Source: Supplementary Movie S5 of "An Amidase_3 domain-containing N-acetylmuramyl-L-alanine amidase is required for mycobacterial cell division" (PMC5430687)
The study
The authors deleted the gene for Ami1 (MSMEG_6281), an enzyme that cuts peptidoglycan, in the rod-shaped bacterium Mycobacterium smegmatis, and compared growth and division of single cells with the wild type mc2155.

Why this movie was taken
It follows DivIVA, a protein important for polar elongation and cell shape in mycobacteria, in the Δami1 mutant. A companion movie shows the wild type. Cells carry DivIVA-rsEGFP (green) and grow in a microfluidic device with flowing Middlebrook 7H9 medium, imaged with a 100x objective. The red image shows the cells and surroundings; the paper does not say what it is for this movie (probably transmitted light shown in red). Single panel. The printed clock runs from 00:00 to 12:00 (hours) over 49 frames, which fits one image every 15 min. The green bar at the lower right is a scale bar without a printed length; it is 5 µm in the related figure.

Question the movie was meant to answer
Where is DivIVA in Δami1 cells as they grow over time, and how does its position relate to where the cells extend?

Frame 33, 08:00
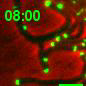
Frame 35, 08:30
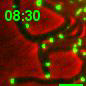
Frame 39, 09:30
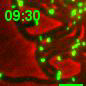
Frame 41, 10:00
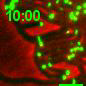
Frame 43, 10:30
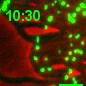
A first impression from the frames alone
One faint DivIVA site grows into an oversized structure, stretches into a string, then resolves into several foci. Seen: a faint patch appears about 07:30, brightens almost in place, and by 09:30-10:00 is much larger than an ordinary cap. It elongates to roughly 3 µm (taking the bar as 5 µm) at 11:15-11:30 and appears as several separate foci by 12:00. The notes follow only small foci separating in the crowd. It starts as one weak site, so chance meeting of already bright poles is not the simplest reading. Inference: it may be a hub of uncut septa, or a multi-branch site, that loads DivIVA for hours and then founds several poles. Stacked poles of tightly packed cells remain possible.

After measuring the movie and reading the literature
Bacterial tip-protein cluster: one site grows, neighbours join
In a crowded colony of amidase-mutant mycobacteria, one faint bar of the pole protein DivIVA brightens about tenfold in 90 minutes, but the oversized, stretched structure seen later forms mostly because two neighbouring bright spots slide into it before everything separates again.

The deciding test, tracing each focus to a cell outline, cannot be run: cells in this crowd are not resolved. What follows concerns one event.

Mycobacteria grow from poles marked by DivIVA. Without the amidase Ami1, septa stay uncut, and the source paper shows septal DivIVA founding sideways poles. The first reader proposed that one faint site became a giant DivIVA hub and then made several poles.

The first half is seen. At 07:30 a faint patch appears and soon becomes a thin bar with two ends, about one cell wide. By 09:00 its signal has risen from 616 to 7772, from a fifth of a normal focus to about twice one, with no bright focus seen entering; a fixed aperture agrees. That it is a filling septum is inference. It rests on movie S4, where 4 of 4 isolated septal sites brighten in place and then show two maxima. Wild type also does the first part: the one septum followed fills to normal and forms two poles.

How unusual is the amount? Of four faint newcomers in this crowd only this one exceeds twice the median focus, and none of the four S4 sites does so while single. That counts against a general overloading of mutant septa, and suggests a double pole, two septa or poles hidden in depth.

The second half is mostly company arriving. Two of two tracked neighbours enter. One held 2707 units and the structure gains 2972 as it is lost at 10:00; the other held 3662 and the gain at 10:45 is 4323, an imperfect match. Then the signal levels off, and the total within 10 pixels stays between 15.8 and 18.2 thousand from 09:00 to 12:00. The string, about 2.5 cell widths, parts into three, four and five maxima. At least three went in, so about two extra foci are unexplained by arrivals and fit splitting.

Large stretched clusters are not special to the mutant: late wild-type crowds form larger ones in cell-width units, though at a later stage and with a threshold-sensitive measure.

The paper prints this cluster in Fig 3 panel II without remark, and reports the underlying process. Its figure and movie legend give different scale bars, 5 and 2 micrometres, so '3 micrometres' is unsafe. Focus growth before branching and focus splitting are known in Streptomyces. This is a new example of a known kind, of low interest.

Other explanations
Single hub that itself makes all five foci: about 5%. For: 90 min of rise without visible arrivals, and a gain of about two. Against: two of two tracked neighbours enter.
Stacking of existing poles from the start: about 10%. For: 2.0-2.8 median units is what two or three poles would give, and vertical arrival cannot be seen. Against: no bright focus approaches in f31-37 and the onset is faint and bar-shaped.
Focus or display artefact: about 5%. For: one focus or contrast jump at f27, saturation later. Against: the jump precedes the event and other foci do not brighten in step.

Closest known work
Nearest: PMC5430687 (source, opened): septal DivIVA in uncut septa making ectopic poles and Y-forms. Same process; it does not describe this site or the amount of DivIVA. 
PMC3297577 (opened, passages): Streptomyces DivIVA foci break off tip foci, grow in place in size and intensity, and start a branch at a critical size. Same idea of loading before a new pole; differs in organism and in small foci left behind tips rather than a septal site. 
PMC6644302 (opened, passages): in M. smegmatis a DivIVA focus marks where a new rod pole emerges; says DivIVA overexpression gives ectopic branching poles (citing Nguyen 2007). The strains here carry an episomal DivIVA plasmid, a possible contributor not tested. 
PMC9878328 (opened, passages): Wag31 point mutants; no such cluster in the passages found. 
PMC12393619, PMC9836265, PMC3585148, PMC7694207: search abstracts only, not opened. 
Left as new: only the unmeasured detail that one crowd site gathers about two poles' worth of DivIVA before neighbours join (n = 1).

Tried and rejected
Mutant-only reading: a fixed G>200 threshold gave no wild-type object longer than 2 um, but with cell-width units and a per-frame threshold wild type has larger ones: 8.23 squared cell widths against 2.83 here and 6.72 in S4; pieces longer than 2.5 widths 3.16% (WT), 1.72% (S5), 2.34% (S4). Neither test is clean: thresholds depend on display scaling and blur, and the largest WT clusters come at about 55-58 h, so stage is not matched.
In-place septal loading as a mutant feature: rejected; the one wild-type septum followed rises from 713 (f11) to 3086 (f20), a normal focus, and forms two poles. 
Overloaded septum as a general mutant feature: 0 of 4 S4 sites and 0 of 3 other crowd newcomers reach twice the median. 
Outline tracing in red failed in the crowd; one width value (2.5 px) was a bad segmentation. The 6 px aperture falls after f44 because the string leaves it, and does not show loss.

